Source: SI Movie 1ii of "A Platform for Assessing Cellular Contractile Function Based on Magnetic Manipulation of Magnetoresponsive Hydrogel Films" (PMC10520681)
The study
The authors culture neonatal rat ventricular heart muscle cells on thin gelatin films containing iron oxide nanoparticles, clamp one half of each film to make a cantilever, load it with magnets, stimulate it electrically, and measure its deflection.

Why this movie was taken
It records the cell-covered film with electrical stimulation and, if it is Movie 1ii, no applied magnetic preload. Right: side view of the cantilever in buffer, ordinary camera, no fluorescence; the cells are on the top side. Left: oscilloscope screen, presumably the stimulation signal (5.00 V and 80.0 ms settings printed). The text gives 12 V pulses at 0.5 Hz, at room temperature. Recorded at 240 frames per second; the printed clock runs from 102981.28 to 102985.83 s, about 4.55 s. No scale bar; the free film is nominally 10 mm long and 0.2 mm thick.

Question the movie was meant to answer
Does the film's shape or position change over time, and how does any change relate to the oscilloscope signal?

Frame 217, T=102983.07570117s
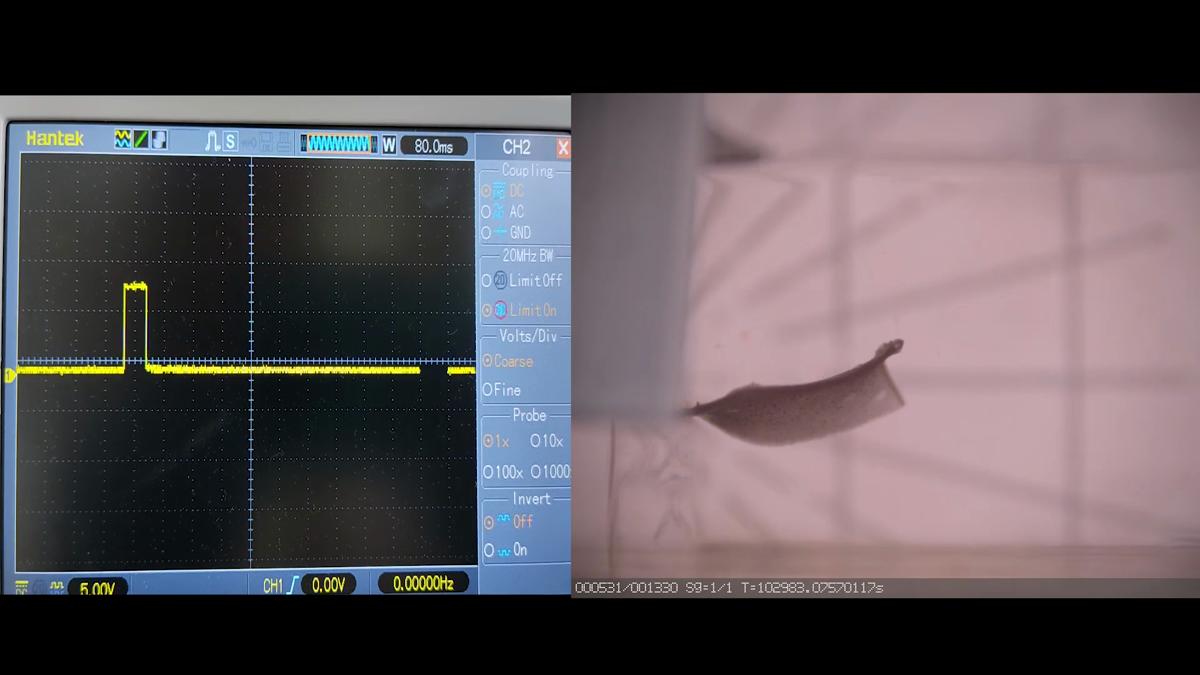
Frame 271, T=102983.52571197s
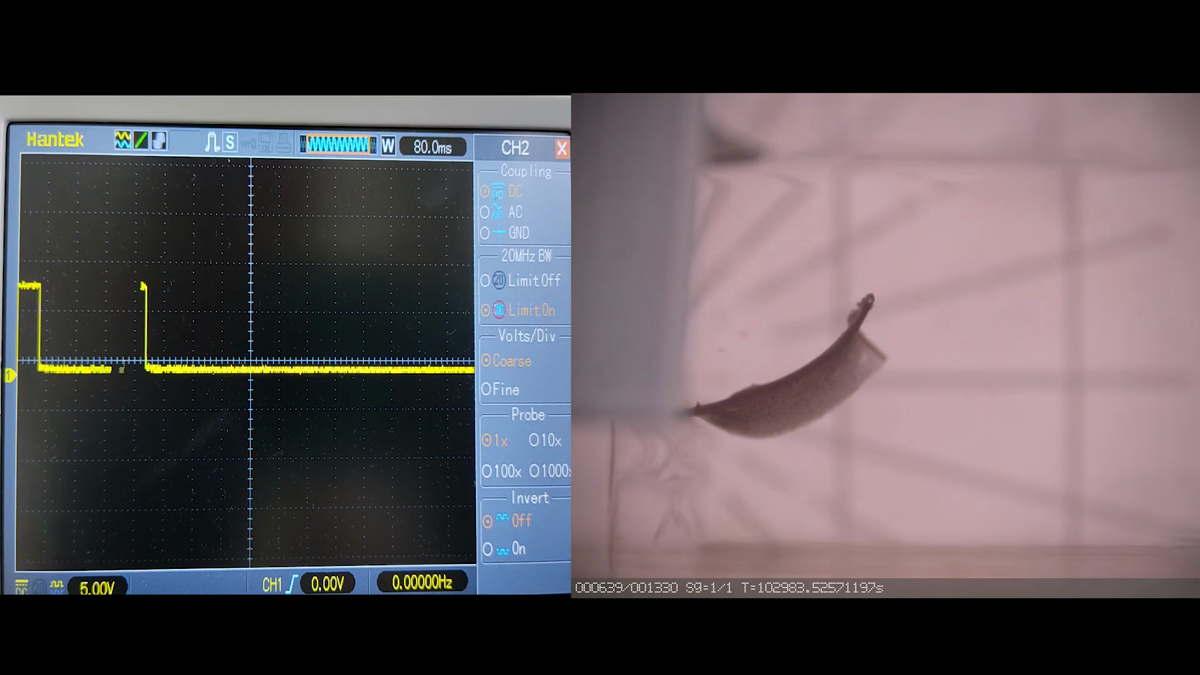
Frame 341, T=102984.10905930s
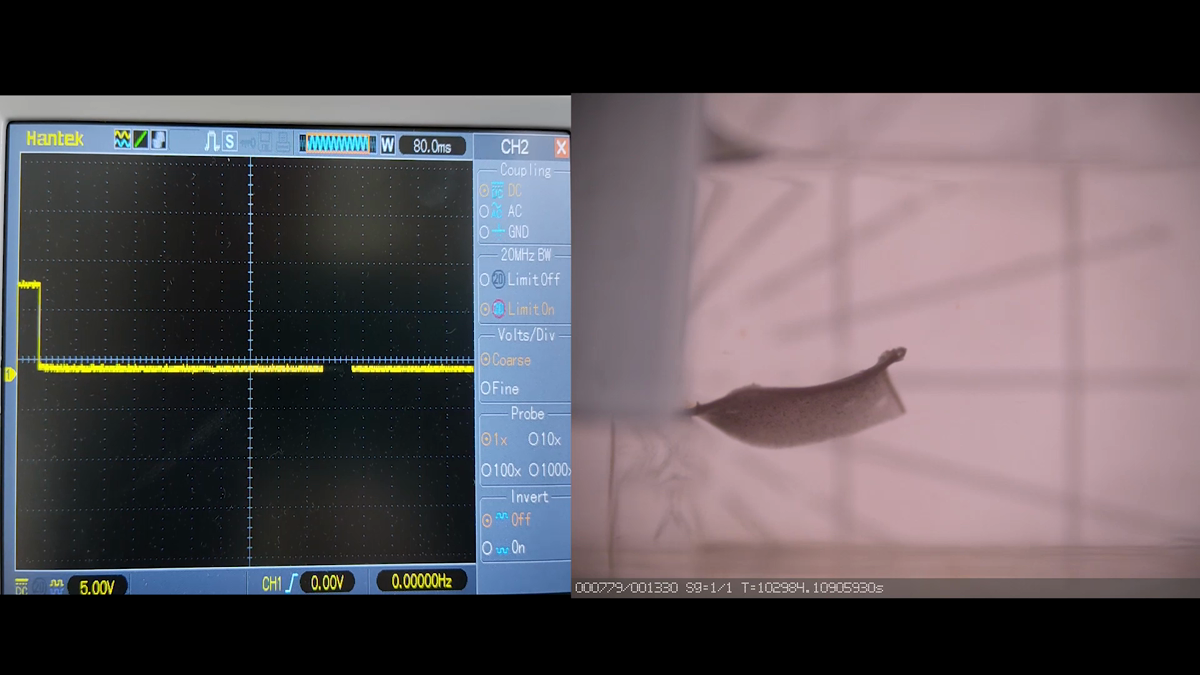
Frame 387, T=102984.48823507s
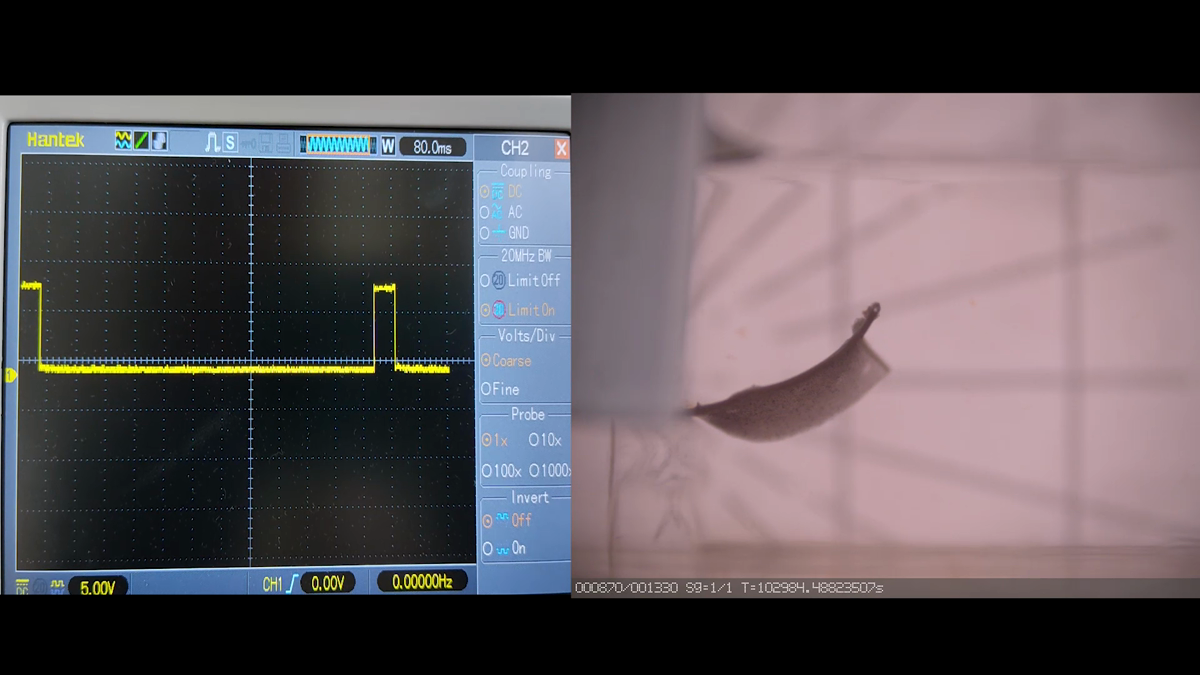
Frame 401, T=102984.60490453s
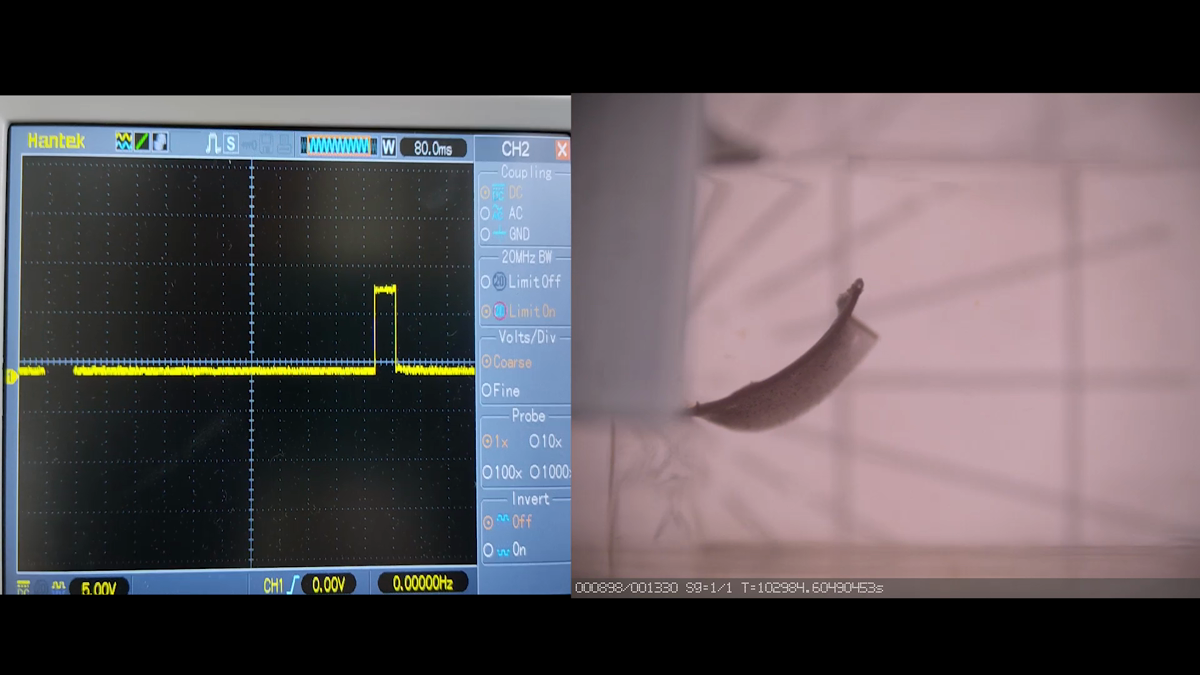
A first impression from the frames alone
The film takes a different shape going up than coming down: a non-reciprocal stroke. Frames: at nearly the same tip height, the near-clamp part and the lower free corner sit visibly lower during a rise than during a fall (rising 250 against falling 341; rising 375 against falling 453). The rising film is more bowed; the falling film has a raised base and straighter middle. So the cycle encloses a loop of shapes, and tip height does not uniquely give the bending state. The earlier notes described the sagging base at onset but not a loop persisting into the climb. Inference: fluid drag, added mass or gelatin viscoelasticity adds phase lag along the film, or cell tension is distributed differently in the two phases. A quasi-static conversion of tip deflection to cell stress would then misplace the timing of force. A non-reciprocal stroke could also pump fluid or give net thrust.

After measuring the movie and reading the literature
Heart-cell film bends differently rising than falling
In one film bent by beating heart cells, the shape on the way up differs from the shape on the way down in every beat, because the part near the clamp lags behind the tip; two other films moved with magnets showed almost no such difference, and the cause is untested.

What could not be tested comes first: no movie changes viscosity or pacing, drives one film both ways, or records calcium along the film. The loop below is seen; its cause is inferred.

A film carrying heart muscle cells on top curls upward when they contract. The first reader said it looks different going up and coming down at the same tip height. In this film that is right, in 4 of 4 rises and 4 of 4 falls. I traced upper edge, tip and lower corner in every frame. At matched tip height the mid-film sits 8 px lower on the rise near the bottom of the stroke, 3 px lower near the top, in a stroke of 88 px. Beats overlay within about 0.1 px and the background moves at most 0.05 px. The mid-film trails the tip by about 10 degrees of the cycle, and the near-clamp part by 30-60 degrees. Twist is present but too small to explain it.

Of two comparable movies, neither repeats the loop. With magnets, the gap stays within beat scatter; with magnets plus stimulation it is at most 1 px. These are different films, the first has few and drifting beats, and the second is stimulated yet loop-free. So the contrast between cell and magnet driving is suggestive, one film against two.

The likeliest cause, at about even odds, is water. Cells bend the film from within, and water resists along its length, most felt at the clamp. A simple beam calculation with hand-picked loading then gives a lagging base for an internal moment and almost none for a magnet-like body force. Tip velocity improves the fit.

Several measurements disagree. The gap is largest near the bottom, not where speed differs most. Most bending lies at a crease beside the lump, and that bend slightly leads the tip. Local curvature phases are irregular. The near-base lag exceeds the model, and the magnet films' shapes also miss it. A slow crease, or later contraction near the clamp, remains possible. Uniform gel viscoelasticity alone would not give the loop, although the gel is lossy.

The parts of the paper I read do not report this. It fits one parabola and assumes constant curvature and negligible kinetic energy; Figure 6C shows stress-strain loops. Figures 1, 2 and 4 were not opened. The physics is known for underwater polymer actuators and fish fins. What is new is the measured loop in one heart-cell film. A warning about magnet calibration follows only if water is the cause. Pumping and thrust are untested.

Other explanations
1. Crease or lump near the clamp with its own slow response, about 22%. For: most bending sits there; the base segment tilts up late in the fall and drops about 9 deg at onset. The magnet films show no such lump, so film difference alone could explain the contrast. Against: smooth motion, and the gap extends to the lower corner.
2. Cells near the clamp contract and relax later, about 20%. For: gives the same sign on rise and fall. Against: field stimulation between large plates should fire the tissue nearly together (established knowledge); the bend at the crease does not lag. No calcium signal for this film, so not excluded.
3. Gel viscoelasticity alone, about 5%. For: G'' is as large as G' in Fig 3D,E. Against: a uniform viscoelastic film under a uniform moment delays everywhere together, giving no shape loop; non-uniform gel is not excluded.
4. Projection or twist, about 3%. Visible face height differs by up to 3.4 px and tip x by 3-5 px between rise and fall, so some three-dimensional change exists, but less than the 8 px shift of both edges.
5. Tracking, drift or frame error: excluded by the 0.05 px background shift and small beat-to-beat SDs.

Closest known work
Nearest opened paper: PMC5732312 (passages), a review of ionic-polymer underwater actuators. Same: internal bending moment on a beam with a complex hydrodynamic load. Differs: synthetic actuator; no rise/fall shape loop in the passages read. What is left as new: the measured loop in one heart-cell film, and its near absence in two magnet-driven films.
PMC10520681 (source, opened): same film, quasi-static constant-curvature model with drag, no shape loop.
PMC5047476 (passages opened): flexible fish fin as a cantilever with dominant added mass. Differs: theory on a swimming body.
PMC4725954 (passages opened): heart muscle thin films, curvature to stress by modified Stoney equation; no drag or shape loop in the passages found.
PMC6161502 and PMC12617052 (search listings only): non-reciprocal strokes of artificial cilia or gels by design.
Ten searches of the open collection found no report of this loop in a heart-cell film. Classic muscular-film swimmer papers did not surface and may cover similar ground.

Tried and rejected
First background division lost the always-covered part of the film; fixed by inpainting. Pulse timing failed the colour threshold, and the panels appear to be composited from separate recordings, so pulse-to-motion delay was not used. A first look for specks showed faint trails but gave no measured flow; the second attempt did not run because calls ended. Pumping and thrust are untested. Acceleration alone does not improve the mid-film fit (R2 0.959 to 0.959), so pure inertia does not explain the loop; velocity does (0.994). Velocity squared did no better (0.991 with acceleration). A gap simply proportional to tip speed is also not supported.

